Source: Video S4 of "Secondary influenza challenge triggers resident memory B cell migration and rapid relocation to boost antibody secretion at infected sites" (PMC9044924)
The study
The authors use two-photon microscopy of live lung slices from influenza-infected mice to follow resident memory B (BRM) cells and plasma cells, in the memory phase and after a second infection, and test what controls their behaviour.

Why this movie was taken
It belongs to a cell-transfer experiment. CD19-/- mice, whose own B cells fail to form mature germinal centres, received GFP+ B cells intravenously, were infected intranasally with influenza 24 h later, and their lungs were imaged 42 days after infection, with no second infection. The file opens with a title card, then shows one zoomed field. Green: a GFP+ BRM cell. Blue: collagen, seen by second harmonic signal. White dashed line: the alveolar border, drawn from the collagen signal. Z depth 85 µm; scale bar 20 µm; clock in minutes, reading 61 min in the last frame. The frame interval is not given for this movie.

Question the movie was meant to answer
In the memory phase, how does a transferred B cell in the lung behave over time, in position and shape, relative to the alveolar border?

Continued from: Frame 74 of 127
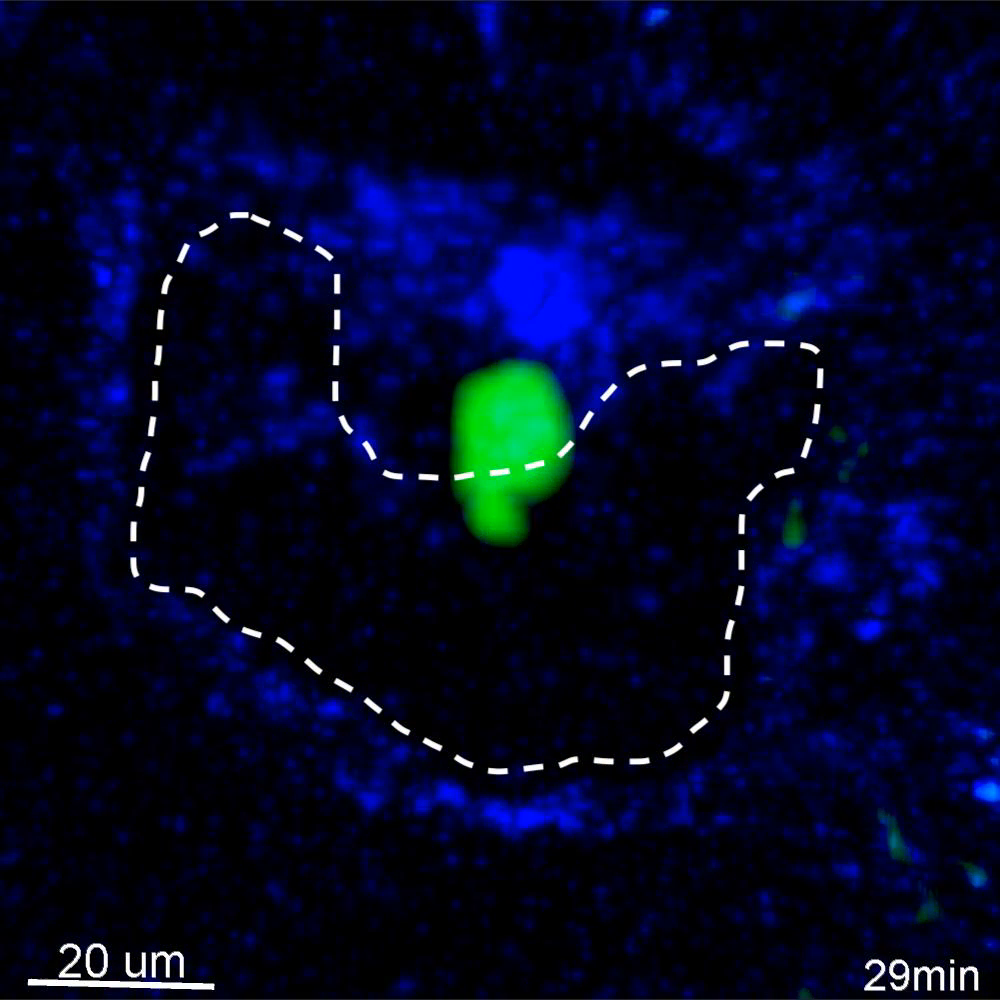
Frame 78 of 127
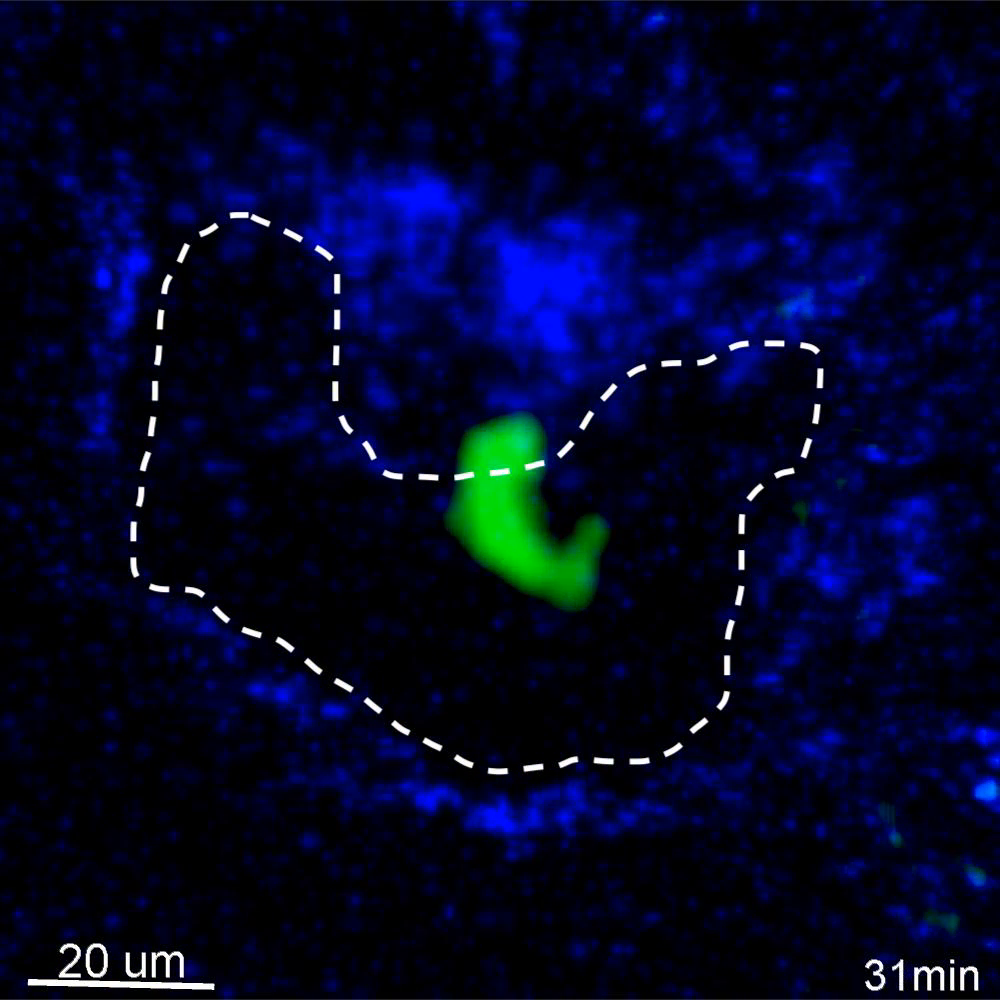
The donor B cell converts its probe into its largest advance so far, carrying about three quarters of its outline past the alveolar border. The finger lengthens first, from about 8 to 12 µm past the line by 30 min, while the body stays broad in the tissue spur. The body then narrows and its rear withdraws 5–6 µm, as the front thickens and reaches about 16 µm past the line at 31 min, no farther than its longest earlier finger but with more of the cell behind it. Actin probably extends the front while myosin squeezes the rear forward. Such sustained growth makes a short-lived bleb less likely.

The tip also curls sideways, then back toward the border as a slim hook, so the cell is changing direction rather than pushing straight on. Crawling needs something to push against: an epithelial surface, a wall out of focus, or perhaps agarose, which this group has used to inflate lungs for slicing (PMC11044945).

About 8–9 µm of cell width now spans the line, weakening my narrow-gap idea, though the nucleus is not resolved. Earlier advances reversed, so lasting displacement is unproven.

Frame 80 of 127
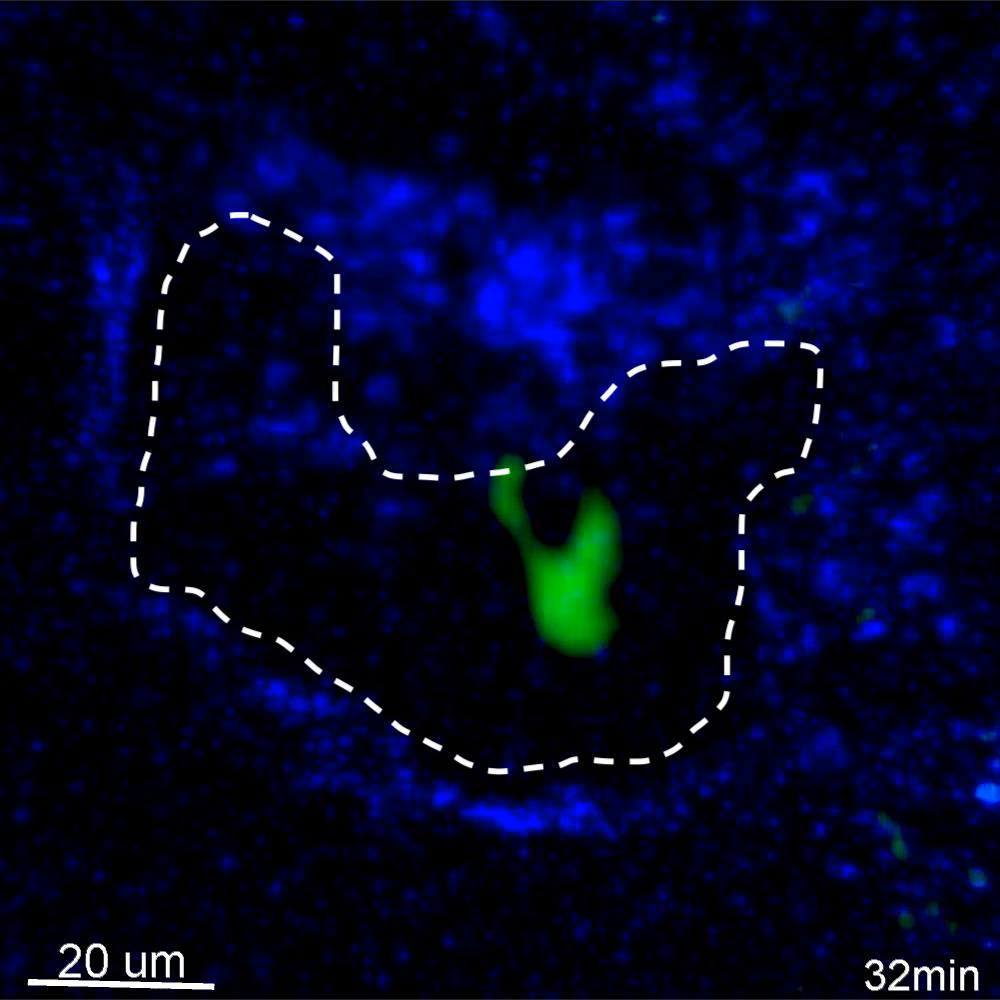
The donor B cell leaves only a thin tail at the alveolar border, with nearly all that can be seen of it now beyond the line, but much of its GFP has dropped out of view. By 32 min it has first drawn out into a V about 6 µm wide in its rear limb, with the bend reaching nearly 20 µm past the line. It then gathers near the bend, reaching about 21 µm, while the rear withdraws about 4 µm and thins to a 2 µm neck.

Between 31 and 32 min its total GFP falls by about 45% and its outline by about a quarter, while the collagen signal stays nearly as bright. Part of the cell has therefore probably thinned or slid to another depth. Myosin probably squeezes cytoplasm forward from the narrowing rear, which behaves like a uropod still attached at the border. Where the nucleus lies cannot be told, so this passage does not settle whether the gap is narrow.

The side hook has grown into a thicker arm pointing back toward the wall, so it is a real second protrusion. The two arms may straddle an unlabelled structure. The loss of signal fits crawling along a wall that slopes out of view, though airspace entry would also be possible, as would a return.

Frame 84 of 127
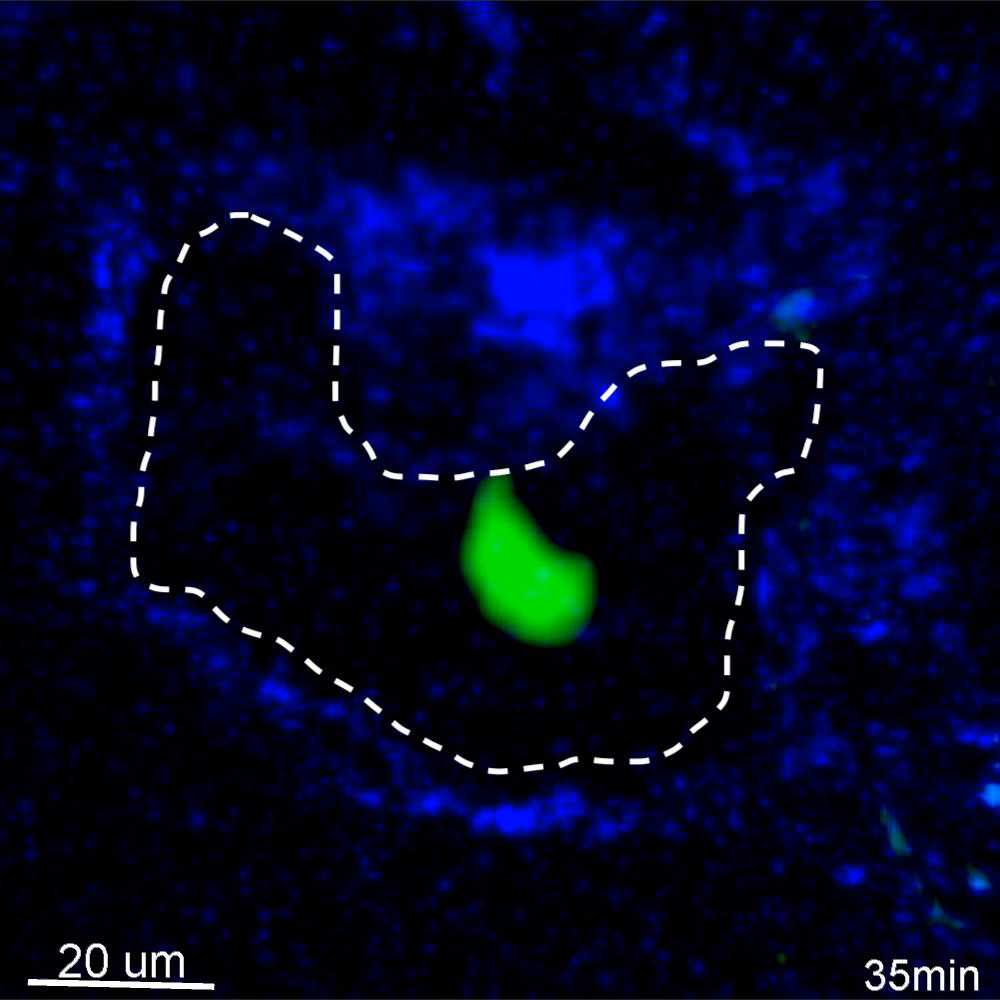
The donor B cell releases its tail and then reaches back to the alveolar border, so full crossing is followed by a reversal. By 33 min it has pulled in the tail by about 7 µm, leaving its whole visible outline past the line for the first time in the frames followed, with a gap of about 6 µm. Myosin contraction, together with loss of adhesion at the border, probably caused this quick recoil.

By 34 min a thin spike rises from the wall-facing side and almost reaches the line near the old crossing site. Within about a minute it thickens into a broad arm, while the side arm, shrinking since 32 min by roughly 7 µm in all, is nearly gone. The far edge withdraws only about 1 µm, so the cell is stretching back more than moving. The side I called a uropod now behaves as a front. Actin may drive a new protrusion, or cytoplasm may refill a tether too thin to detect.

Total GFP climbs by about 60% as the cell gathers, too fast for synthesis, so the part missing at 32 min was probably thin or at another depth. Crawling on an unseen wall remains as plausible as airspace entry.

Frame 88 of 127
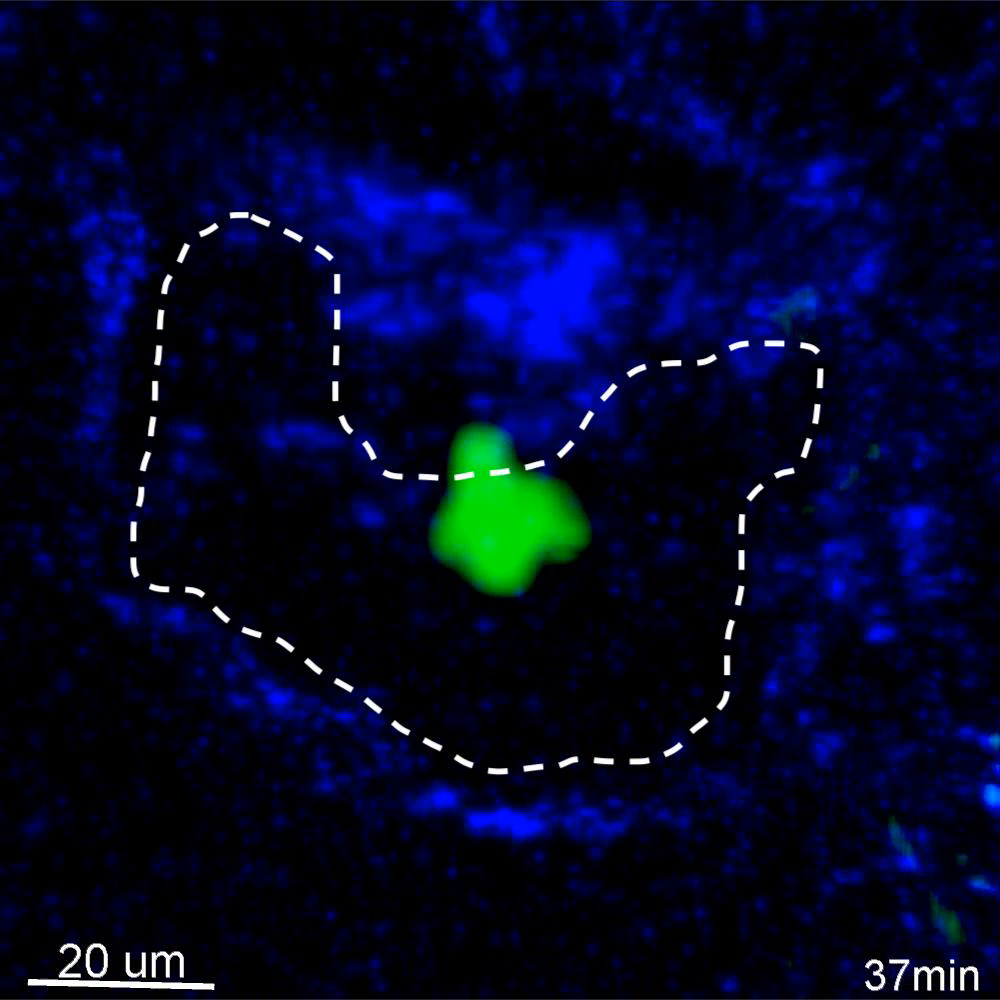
The donor B cell follows its reaching arm back and re-enters the tissue spur, so its full crossing was an excursion and not an exit. The wall-facing arm first broadens at the alveolar border, and by 36 min cytoplasm has gathered there while the far end still trails. Only then does a blunt tip cross the line, growing to about 6–7 µm wide and 5–6 µm into the tissue by 37 min. The far edge withdraws about 5 µm over the interval, so what was mostly stretching at 35 min has become real movement.

Actin probably drives the returning front, with myosin pulling in the old one. Short side lobes also appear, suggesting that competing protrusions persist while the front resets.

The return near the earlier crossing site suggests a favoured path, and the cell evidently still has traction, which argues against passive shedding into the airspace. Most of its outline remains past the line, and crawling along an unseen wall is still possible.

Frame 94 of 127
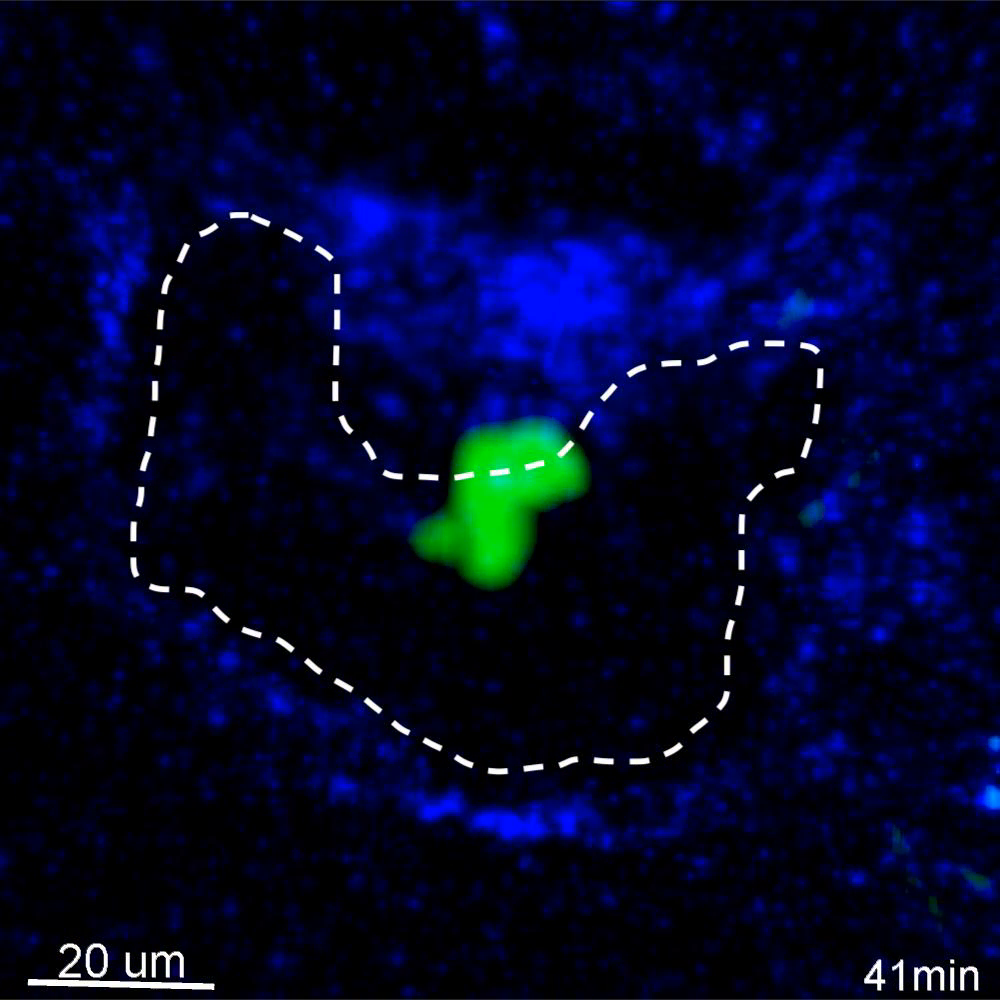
The donor B cell shifts cytoplasm back into the tissue spur without fully withdrawing from beyond the alveolar border. The returning finger widens from about 6–7 to 9–10 µm by 39 min, while the trailing half loses one side lobe and narrows to a column 8–9 µm across. Myosin probably squeezes contents forward into an actin-driven front. The far end moves only about 1 µm, however, so this is mostly redistribution within a straddling cell, and the return I described at 37 min is incomplete.

The front peaks at about 8 µm into the tissue by 40 min, then retreats roughly 2 µm and spreads sideways, bending along the border and partly overhanging it. Collagen signal overlaps its edge, so fibres may be deflecting or guiding it, though overlap in depth is possible.

The opposite side lobe persists and lengthens by about 2 µm near 41 min. The trailing half therefore still competes with the front, consistent with local patrol.

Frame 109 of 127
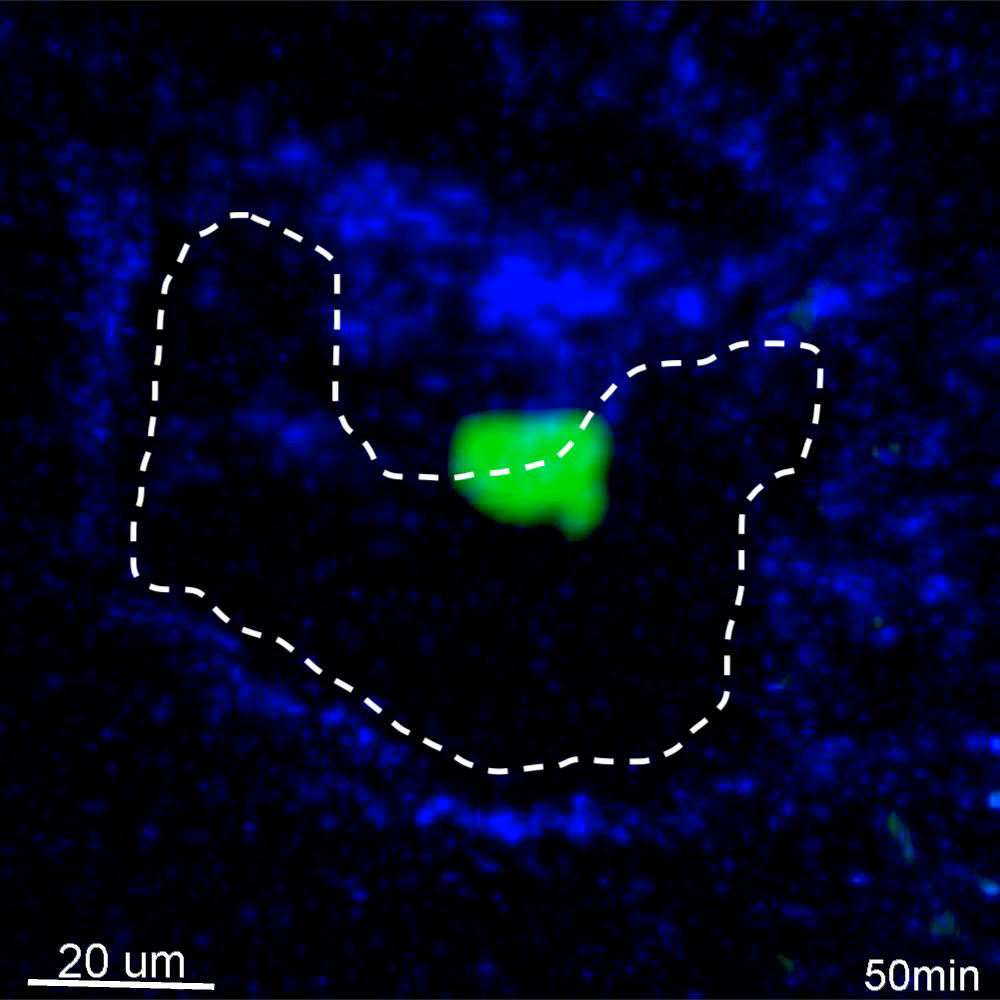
The donor B cell stops travelling and settles astride the alveolar border, while its edges keep remodelling, so it is parked rather than inactive. By 43 min it has absorbed the side lobe and trailing column into a compact body about 15 µm across, probably by myosin contraction. Its tissue-side edge then holds within about 1–2 µm, so the return stalls halfway.

At 45 min the cell puts out four corner lobes, two on each side of the border. No single front wins: the airspace-side lobes shrink unequally, one leg remains at 49 min, and by 50 min a short leg stands at the opposite corner. Actin probably drives these competing protrusions without a dominant polarity. The tissue-side notch faces collagen strands at 45–47 min, so fibres may again be blocking its middle.

By 50 min the cell is flatter along the border, with its far edge withdrawn about 5–6 µm since 41 min. This could allow it to sample both sides, although a wall overlapping in depth remains possible.

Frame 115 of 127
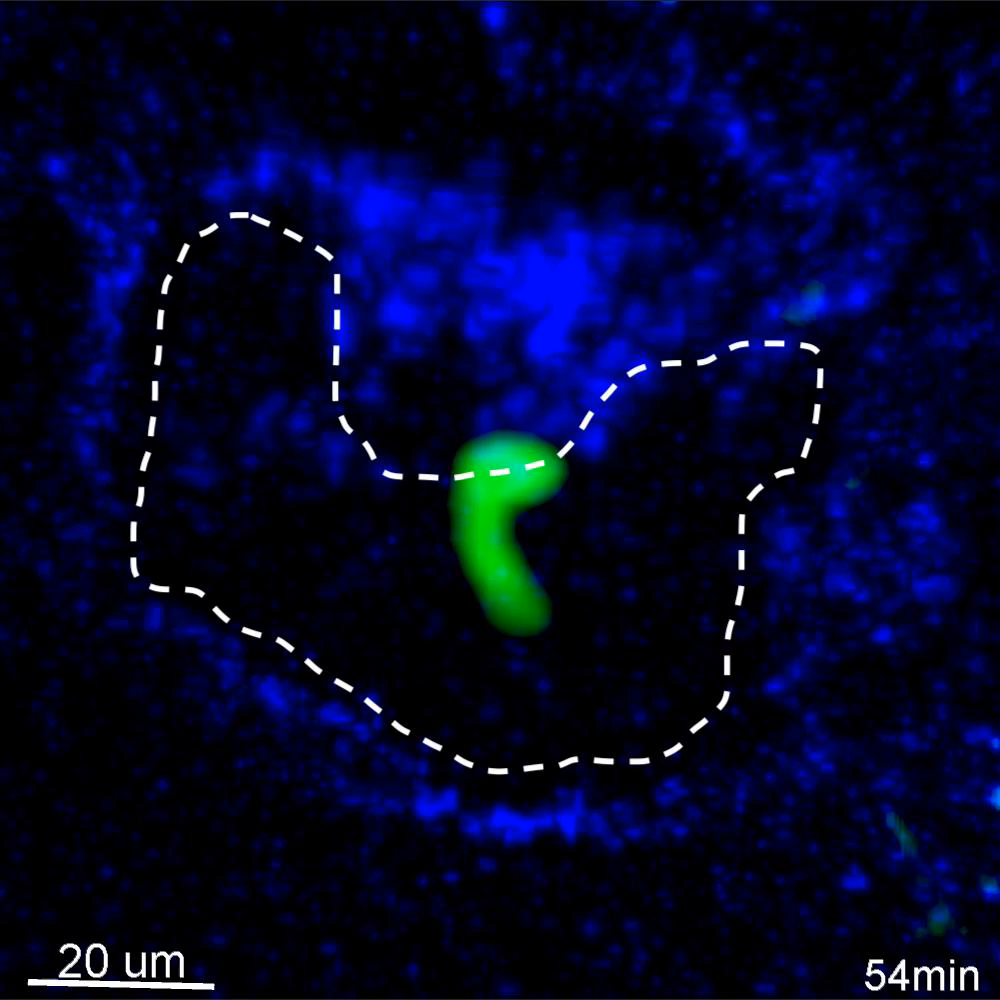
The donor B cell breaks its stalemate at the alveolar border and repolarises, so the parked state lasted only minutes. At 51 min the older leg still stands and a tissue-side lobe advances about 2 µm along the border. By 52 min a second leg appears at the opposite corner on the airspace side. This newcomer wins: by 53 min the older leg is absorbed, and the new one grows from about 8 to 17 µm past the line by 54 min, near 4 µm/min.

As the arm elongates at a fairly steady 6–7 µm width, the body narrows from about 17 to 12 µm along the border and its tissue-side edge withdraws. Actin probably sustains the chosen front while myosin drives cytoplasm into it and retracts the losers; the steady elongation makes a single bleb less likely.

The body still straddles the border, so this is extension rather than a second full crossing. The arm's curve may follow an unseen wall.

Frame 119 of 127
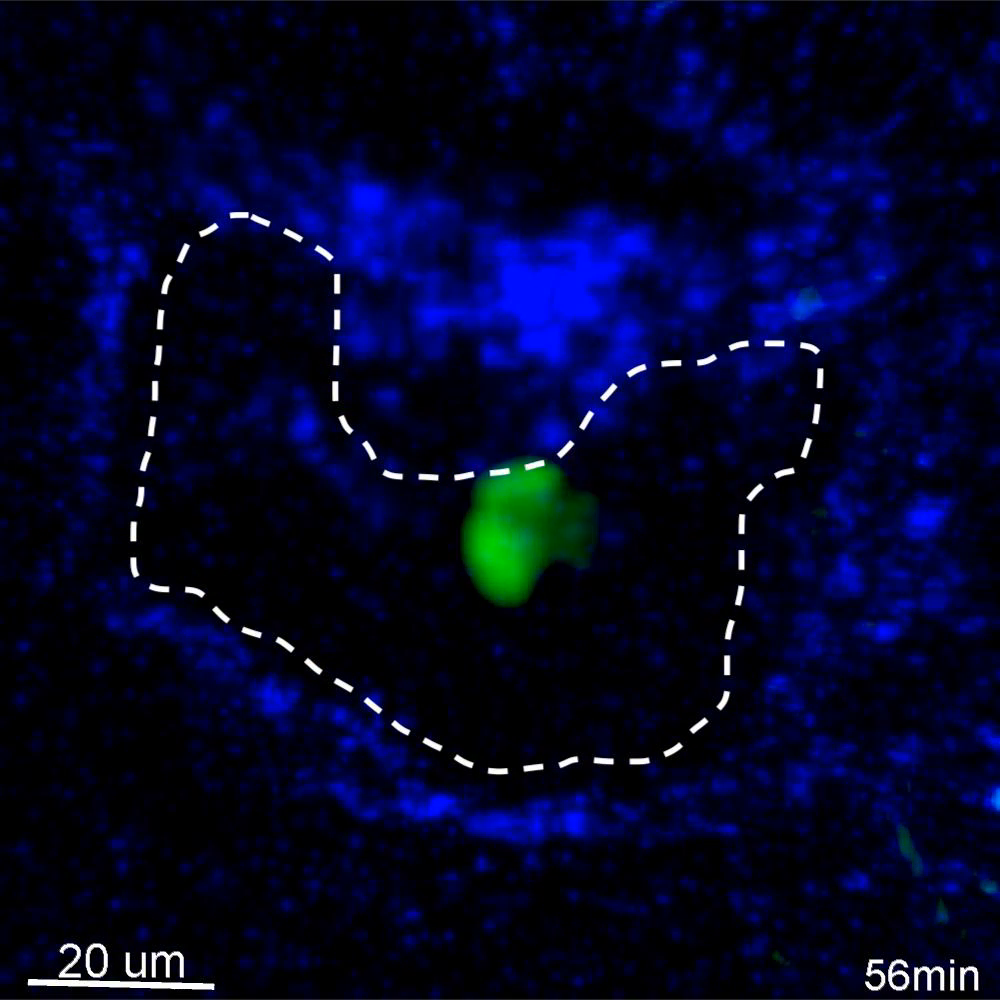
The donor B cell brings its body after the arm, making a second crossing of the alveolar border, then quickly starts to repolarise. From 54 to 55 min the tip barely advances while the tissue-side edge withdraws about 4 µm to the line, leaving a slim cell 18–19 µm long that still abuts the old crossing site. Myosin probably squeezes the rear contents into the arm, so the extension I described at 54 min did become a body crossing.

By 56 min total GFP falls by about 40%, first along the wall-facing flank, while the collagen signal holds, so part of the cell has probably thinned or left the imaged depth, as at 32 min. A faint lobe then appears on that flank within about half a minute, reaching 4–5 µm sideways on the airspace side, as the tip draws back about 3 µm and the opposite edge creeps roughly 1 µm over the line. Actin may be opening a new front as the old one retracts. The lobe's dimness suggests that it too is thin or at another depth, so rotation or spreading on an unseen wall could look similar. The cell remains tied to this border region, consistent with local patrol.

